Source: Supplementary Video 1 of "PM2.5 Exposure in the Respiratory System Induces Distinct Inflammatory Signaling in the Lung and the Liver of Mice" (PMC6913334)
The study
The authors put PM2.5 into the airways of mice through a tracheal catheter and examine immune cells and gene expression in the lung and the liver 24 h and 48 h later.

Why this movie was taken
It is the lung control. LysM-GFP mice received deionized distilled water into the trachea instead of PM2.5. The lung of the live, anaesthetised, ventilated mouse was exposed by removing ribs and filmed by two-photon microscopy, without flushing the blood vessels. Left panel: 24 h after water; right panel: 48 h after water; whether these are different mice is not stated. Green: LysM-GFP cells, labelled as neutrophils. Red: 70 kDa Dextran-Texas red injected into the blood, showing blood vessels. The printed clock runs from 00:00 to 10:00, apparently min:s. About 11 distinct images, so probably about 1 min apart (not stated). Scale bar 50 µm.

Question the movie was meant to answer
How many neutrophils are present in the control lung at each time point, where are they relative to the vessels, and what are their shape and movement?

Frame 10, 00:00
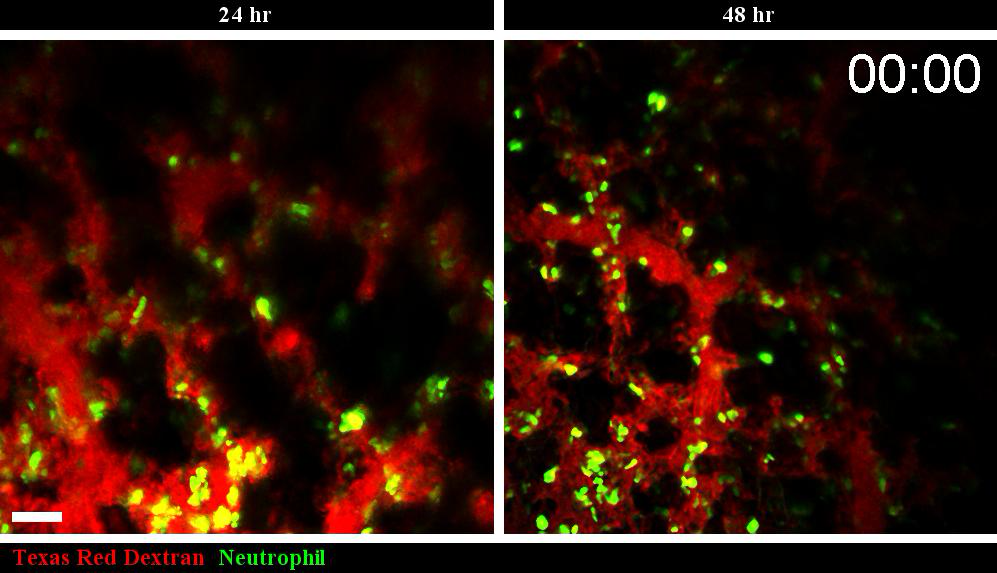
The lung is a gas-exchange sheet in which air-filled alveoli, dark here, are wrapped in capillaries fed and drained by larger vessels, all outlined by plasma dextran. Lung capillaries are often narrower than a neutrophil, so even healthy lungs are known to hold a large marginated pool: cells that squeeze through slowly, pause and move on, ready to respond to inhaled threats. This control tests how that pool looks and behaves after water alone, so that any recruitment, clustering or change in movement caused by PM2.5 can be judged against it.

Both lungs already contain many LysM-GFP cells. At 24 h they line the alveolar walls and crowd into a dense group over a dextran-rich region, where the overlapping signals fit cells held in or against vessels, though overlap alone cannot prove they are inside. One elongated, beaded profile probably marks a deformed cell or several in single file within a capillary. At 48 h the cells are more dispersed and mostly compact and rounded, with a looser cluster among fine capillaries. A few lie over dark airspace; these could be alveolar macrophages, since LysM also marks monocytes and macrophages. Water instillation and surgery may themselves have attracted cells, and one still cannot separate arrested from crawling cells.

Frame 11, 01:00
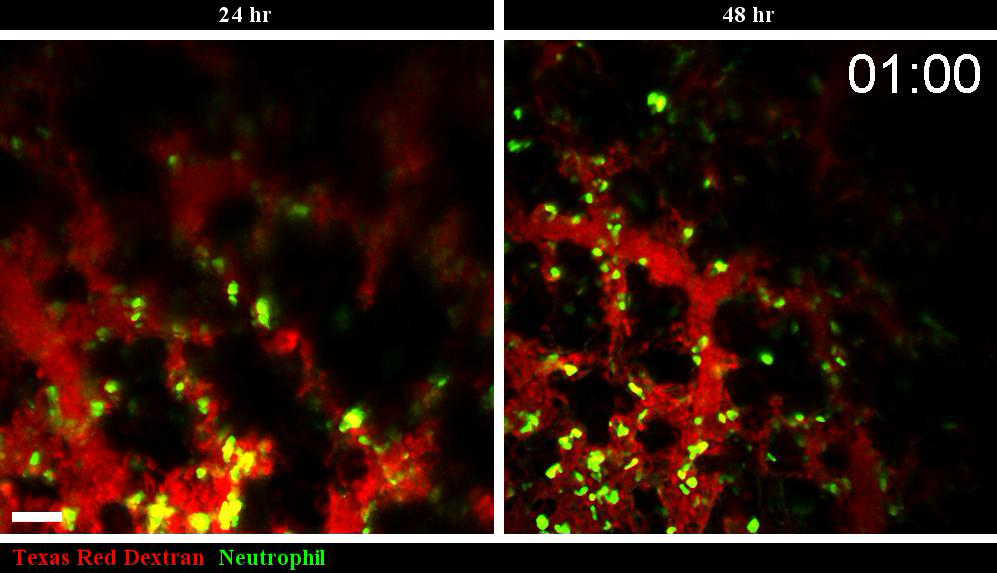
The marginated pool is turning over locally while much of it stays put, more visibly in the 24 h lung. There, a knot of cells within the dense group is gone a minute later and neighbouring cells are rearranged, while a pair appears along an alveolar wall and another cell beside the large vessel. Cells that release from a tight capillary segment can be carried away by blood within seconds, so frames a minute apart would catch only the loss or arrival. However, GFP and dextran both dim across this field by about a sixth, and dark, probably air-filled spaces open within the dextran-rich area, so a slight change of depth or inflation may account for some losses.

The beaded profile is now two or three separate bodies, favouring several cells in file over one stretched cell. At 48 h about four in five cells hold position, including the one over airspace, which fits arrested neutrophils or, for that cell, a resident macrophage. The remainder appear, vanish or shift, with no sign of mass recruitment.

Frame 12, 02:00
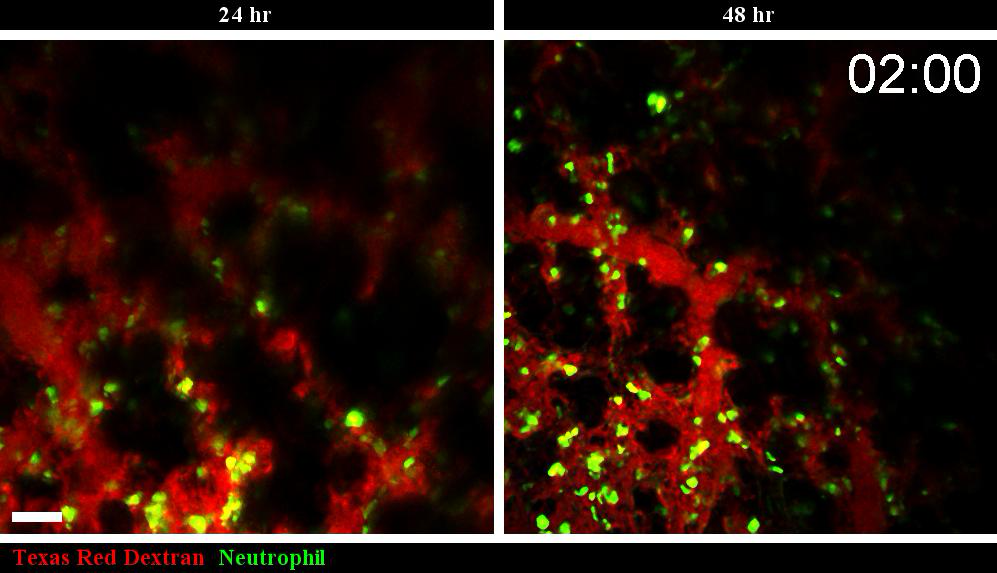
The 48 h lung changes its local inflation or depth as its cells exchange. The large airspace beside the capillary field narrows by over a third while a fine dextran-filled mesh, probably capillaries of its wall, appears around its edge. Detectable cells rise slightly, but mainly in places that were dark before, so tissue coming into view explains the gain better than recruitment. Most cells beside the large vessel hold, as arrested cells would. Elongated profiles appear in a small branch and above the vessel, probably cells deforming as they pass. The bright cell over airspace has faded from view, which weakens my earlier reading of it as a settled macrophage; it moved or left focus.

In the 24 h lung, the former beaded file dims to faint profiles and the pair along the alveolar wall is lost, while two cells beside the large vessel hold. Next to the lost pair, an elongated group shrinks to one compact body, and a brighter pair occupies a septum nearby. The dense group shows separate round cells, probably several neutrophils in adjoining capillary segments rather than a fused swarm. Vessel outlines change little here, but both signals keep dimming, so not every loss is a release.

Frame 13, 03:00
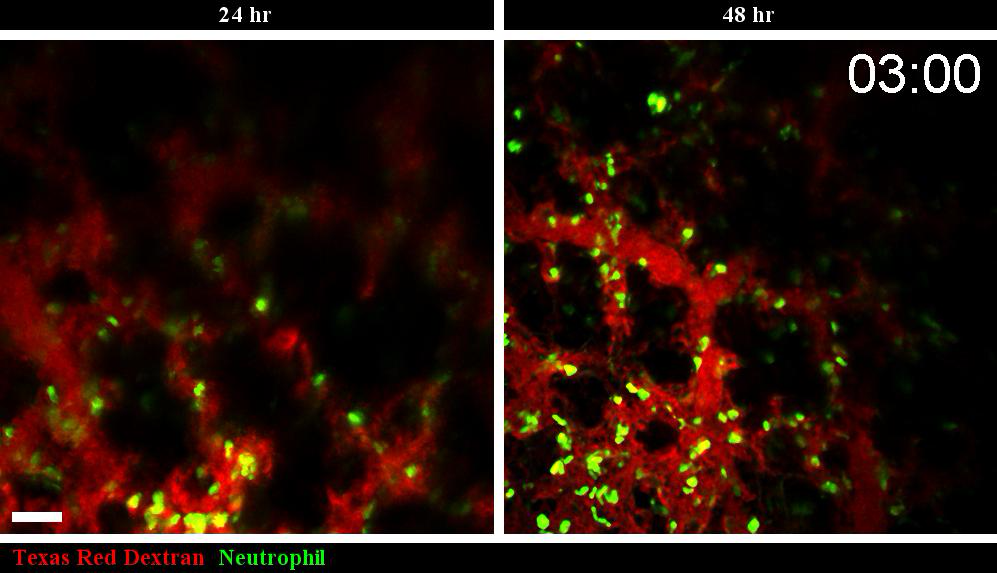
The 24 h lung keeps swapping cells at its narrow capillary sites while the group as a whole stays. Around one large alveolus, a cell on the near wall is lost while its neighbour holds, and a small cell joins a faint one farther along. On the facing septum, the bright pair is replaced by a body about one cell diameter away, either a short hop or a new arrival. In the dense group, one clump beside the dextran-rich loop largely disappears as more cells show along its lower edge. Nearby vessel outlines barely change, so local release and lodging probably explains much of this, although the cells could also be crawling.

At 48 h, most cells have not moved, as expected of arrested neutrophils. The elongated profiles in a small branch are gone, fitting transient passage, and a stretched profile above the large vessel now reads as separate beads, probably cells in file. Neither lung shows clear net recruitment.

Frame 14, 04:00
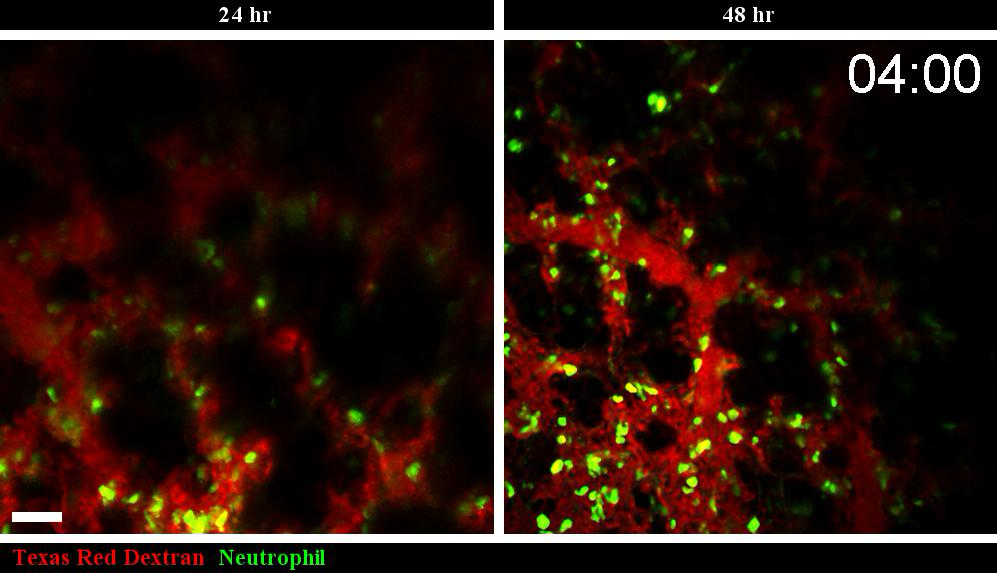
A dense capillary site in the 24 h lung is now partly emptying, as expected if clustered neutrophils are queued in narrow segments rather than locked into a growing swarm. In the dextran-rich loop, a clump of several cells is reduced to one compact body, with dimmer cells on its alveolar side. Some cells may have shifted that way while others were washed out, but the minute-long gap hides their routes. Along the lower edge, a bright group appears about 20–30 µm from an earlier cell where only a faint profile lay, from arrival, crawling or a small depth change. Cells on the septa around the large alveolus mostly hold, though one beside the large vessel is lost.

At 48 h, most neutrophils beside the large vessel stay put. The beads above it thin to one bright cell, supporting transit in file, while short new rows form in the capillaries below, probably where cells queue. Local exchange continues without clear net accumulation.

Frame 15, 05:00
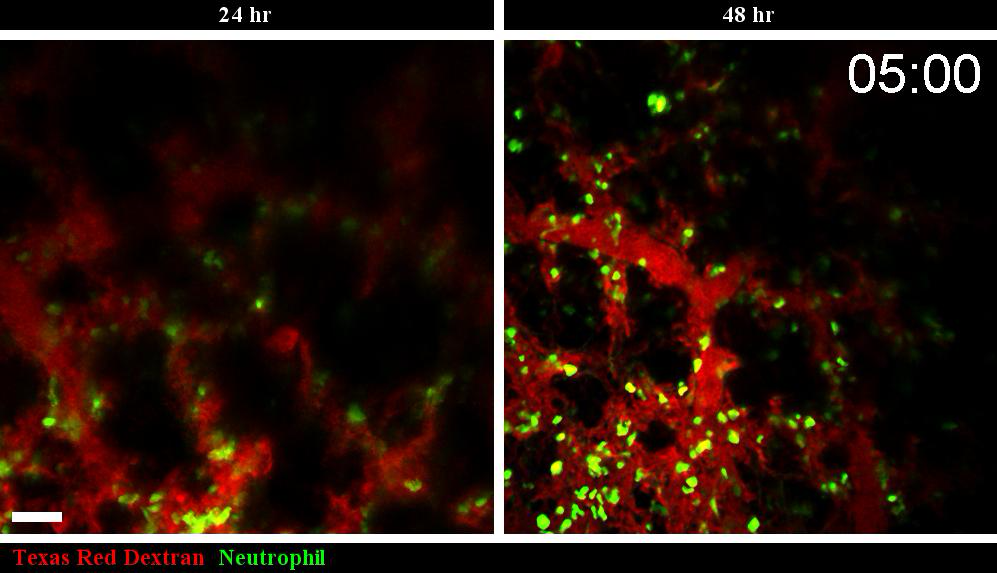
The 24 h lung keeps exchanging cells between neighbouring capillary segments while its basal cluster remains held. The compact cell left in the dextran-rich loop is now gone, and the group on its alveolar side is brighter, so some cells may have shifted there, though washout plus new lodging would look the same. The bright group that arrived at the lower edge a minute ago has already faded to a few dim bodies, too brief for firm arrest unless it left the focal plane.

Beside the large vessel, a short cell is replaced by a thin, stretched profile with a bright compact body nearly 30 µm farther along. That is fast for a crawling neutrophil, so the body probably arrived with flow, with the thin profile a cell deforming in a narrow segment.

At 48 h, cells along the large vessel still hold. The short row below it has broken up, supporting a temporary queue, while others line up nearby. Net recruitment remains unclear.

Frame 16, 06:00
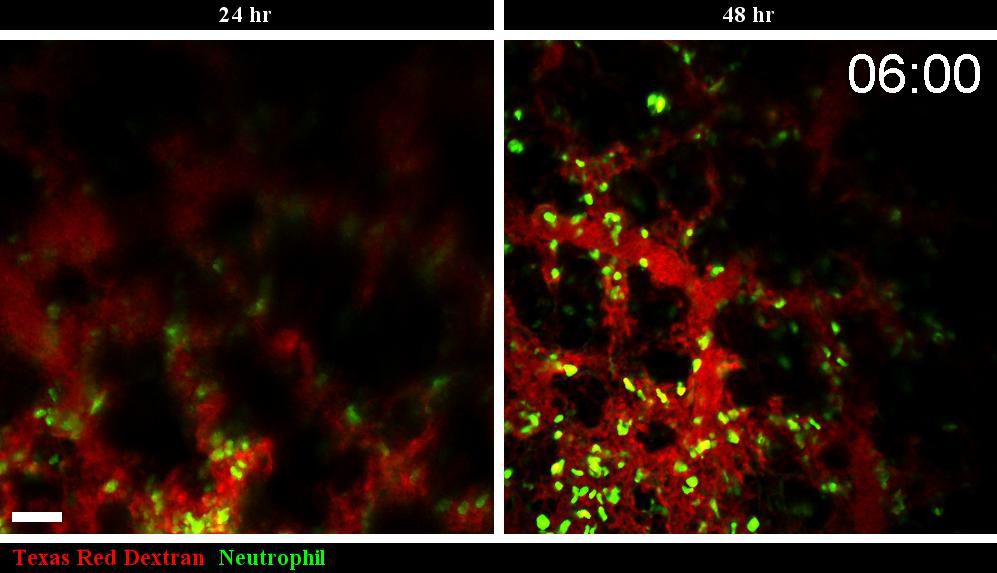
The 24 h lung refills a capillary site it had just emptied, which fits narrow segments repeatedly catching and releasing neutrophils. Several separate round cells now occupy the dextran-rich loop and its alveolar side, while the basal cluster persists. Beside the large vessel, the bright compact body that arrived a minute ago is replaced by smaller profiles and an elongated cell nearby, so its stop was brief unless it left focus. Cells on the septa above dim together, more likely a depth change than simultaneous release.

At 48 h, cells along the large vessel hold again and another appears on its upper wall, while a pair in the capillaries at the field's edge is lost. Along an alveolar wall, neighbouring cells stay in place but lengthen in parallel. They may be deforming within aligned capillaries or beginning to crawl, though breathing motion during the scan could stretch them too. Below, the loose cluster gains a few profiles and rearranges, without clear net recruitment.

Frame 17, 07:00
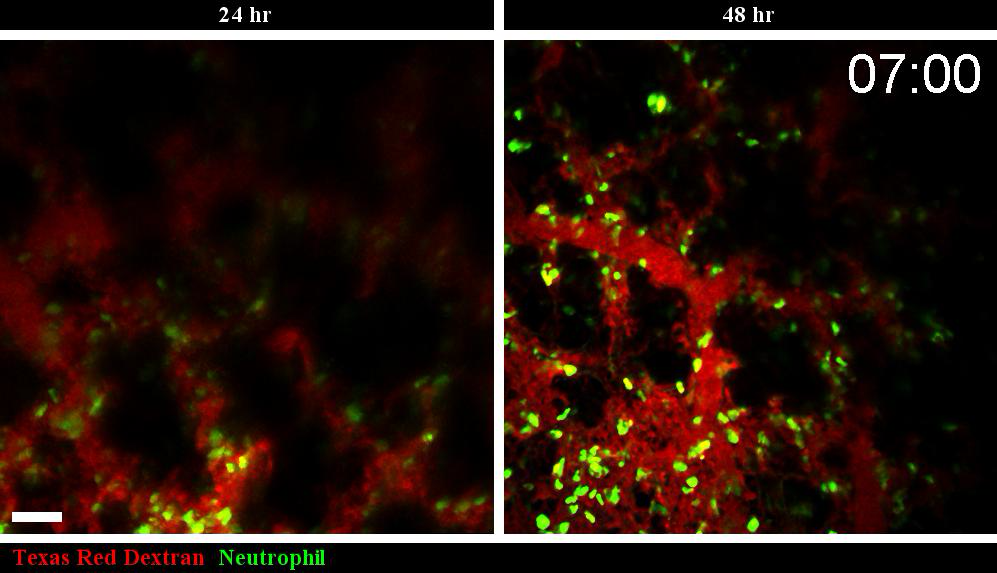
A small alveolar airspace in the 48 h capillary field disappears within a minute, replaced by a continuous fine mesh of dextran-filled capillaries. The airspace probably deflated or its wall moved into the imaged plane. A plasma leak is less likely because the new signal is a mesh rather than a smooth filling and larger airspaces nearby stay dark. A few more cells are detected in this lung, mostly where tissue was dark earlier, so this is not clear recruitment.

Cells still exchange one site at a time. In the row along the alveolar wall, one bright cell is gone and its neighbour has shortened almost in place, so last minute's lengthening was probably brief squeezing or breathing distortion rather than crawling. In a thin branch off the large vessel, a single cell has become a tight V-shaped group of perhaps two or three, as expected if later cells lodge against the first. A short row also sharpens in a distant septum, by arrival or a small depth change.

At 24 h, the dextran-rich loop now holds mainly a bright pair, while the basal cluster and the elongated cell beside the large vessel remain.

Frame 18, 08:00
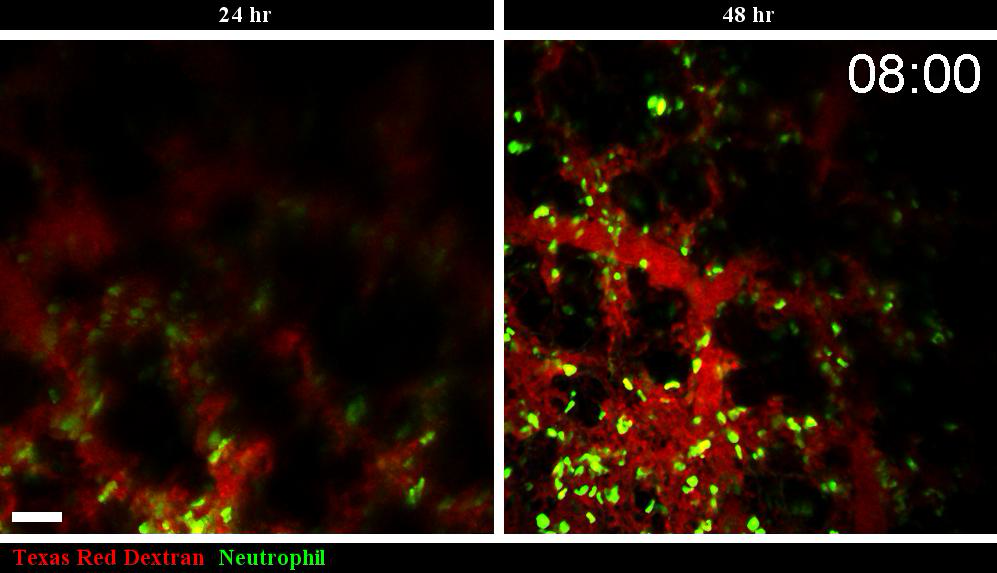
The capillary bed around one 24 h alveolus releases cells at one site and holds them at others. The bright pair in the dextran-rich loop is gone, leaving that vessel still filled with plasma, so loss of the cells is more likely than loss of the vessel from focus. On its alveolar side, a bright elongated group remains, and another lodges on the opposite lower wall. Several of these profiles stretch in the same direction, so breathing motion may exaggerate their deformation. Dim cells appear together along the upper wall, which fits a small depth change at least as well as simultaneous arrival. The basal cluster persists.

At 48 h, the V-shaped group in the thin branch is down to one compact cell, supporting a brief pile-up that cleared, and most of the row in the distant septum is lost. Beside the large vessel, one compact cell is replaced by an elongated profile almost in place, probably squeezing or starting to crawl. Net recruitment is still not evident.

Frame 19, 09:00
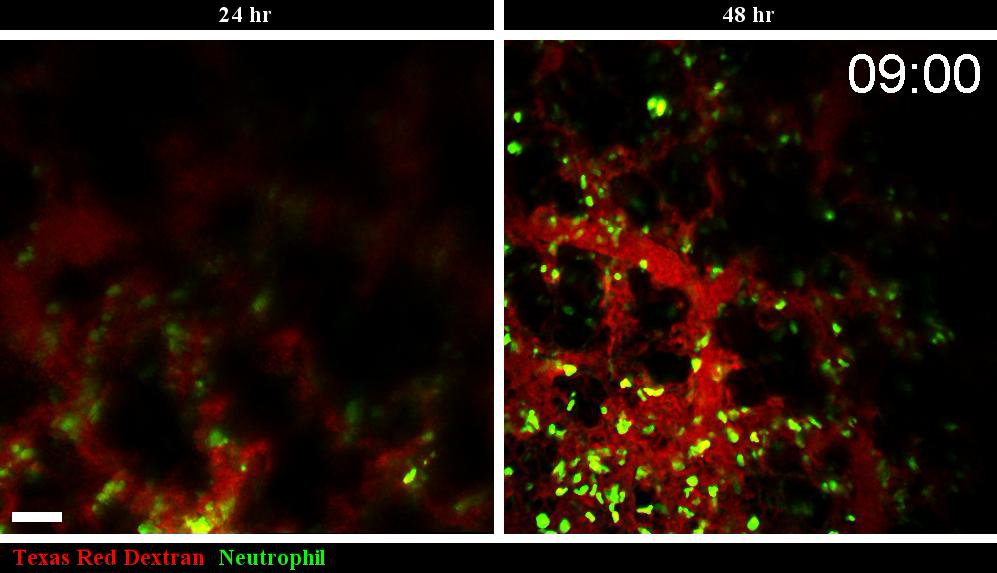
Neutrophils in the 48 h lung change shape and shift locally while most of the pool stays lodged, the clearest hint so far that some are crawling. Along the alveolar wall beside the large vessel, an elongated cell is replaced by a longer body nearly 20 µm farther along. That is fast but possible for a crawling neutrophil, though one cell leaving while another arrives would look the same. Its neighbour shortens almost in place, and another cell next to a small airspace turns from steep to nearly flat, so being held in position does not stop a cell from remodelling its shape. A bright cell lodges below the large vessel's branch and a few join the loose cluster's lower edge, but the cluster otherwise persists.

At 24 h, the elongated group beside the dextran-rich loop dims and shortens, while an elongated body on a distant septum becomes compact, fitting release, squeezing or slight depth change. The basal cluster remains. Clear net recruitment is still absent.

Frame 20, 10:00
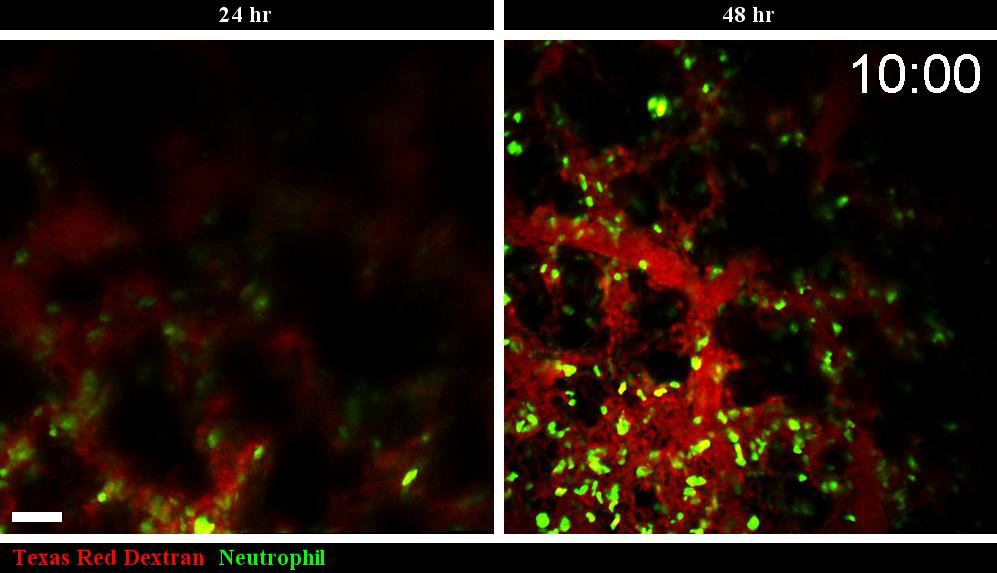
The 48 h neutrophil pool ends the ten minutes as a mix of held cells and cells being exchanged or reshaped nearby. Several cells brighten or appear together around a small airspace beside the lower end of the large vessel, from lodging or from tissue moving into view. Next to them, a recently lodged cell is gone and a dim profile gives way to a long, brighter body below a cell that held, probably squeezing or queuing in file. On the alveolar wall, two shorter bodies lie where the long one was, one nearly in place and one about 20 µm farther along. The long profile may therefore have been two touching cells, which weakens my earlier crawling interpretation, although one cell could have shortened as another arrived.

At 24 h, a compact cell lodges at the tip of the dextran-rich loop, and the basal cluster persists. Across the movie, both lungs show a sizeable pool with local turnover. Detected 48 h cells rise by about half, mostly in places that began dark, so recruitment is not established. At 24 h GFP and dextran have both fallen by about 60%, making cell numbers unreliable.

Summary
Lung capillaries often hold neutrophils because many segments are narrower than the cell [PMC12126238], leaving a reserve that can respond quickly to inhaled threats. Both control lungs contain such a pool from 00:00, concentrated along dextran-filled alveolar walls and vessels. One fraction stays: at 48 h, about a third of the starting cells are found in place in every frame to 10:00, many along the large vessel. Another turns over, with about a quarter of 48 h cells lost or displaced each minute. At 24 h, the dextran-rich loop loses a clump by 04:00–05:00, refills at 06:00, empties at 08:00 and gains a cell at its tip by 10:00. At 48 h, a V-shaped group forms in a branch at 07:00 and thins by 08:00. Squeezing, queuing and release probably explain this, though crawling remains possible.

The tissue itself also changes. At 48 h, one airspace narrows at 02:00 and a small one is replaced by capillary mesh at 07:00, as expected from local deflation or a depth shift. Detected cells rise from about 96 to 144, mostly in places that were dark at the start; cells in tissue already filled with dextran change far less. Tissue coming into view therefore explains much of the rise, and a small true accumulation remains possible. At 24 h the basal cluster persists while GFP and dextran both fall by about 60% without clear added blur, so signal is being lost from the whole field, for a reason the movie does not show.

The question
The movie answers partly. At 00:00, roughly 90 LysM-GFP profiles are detectable in each field, with a dense group at 24 h and a wider spread at 48 h. Clusters prevent exact counts, and 24 h fading from the first minute makes later comparison unreliable. Most cells overlap or border dextran-filled vessels; without depth information, inside and outside cannot be separated. Most are compact, with some elongated, clearest at 48 h in 08:00 and 10:00. Many 48 h cells stay put from 00:00 to 10:00 while others appear or vanish within a minute. Minute spacing cannot establish paths, speeds or crawling; other work gives about 10 µm per minute for crawling in control lungs [PMC11615809].

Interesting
First, the 24 h loop repeatedly loses and regains cells, so certain capillary segments may be recurrent traps. Moderate confidence, since the signal fades throughout. Test with fast, motion-corrected z-stacks and a vessel-wall label, measuring diameter and dwell time.

Second, a few large, bright 48 h bodies, including one high in the field near faint vessels, move no more than about 6 µm in ten minutes. They may be alveolar macrophages or tightly held pairs of neutrophils, since LysM marks both lineages [PMC5607179]. Low to moderate confidence. Test with Ly6G and Siglec-F labels, the former also injected intravenously to mark blood-exposed neutrophils.

Third, two 48 h airspaces shrink or vanish as more cells become visible. The new dextran is a fine mesh and other airspaces stay dark, so local deflation or a depth shift fits better than a leak. Detected cells also rise over ten minutes in both panels of the PM2.5 lung movie, so such a rise is not specific to treatment and a late frame could mislead a group comparison. Moderate confidence in the change, low in its cause. Test with fixed-volume stacks, recorded airway pressure, a brief re-inflation, reduced laser exposure and uninstilled mice.

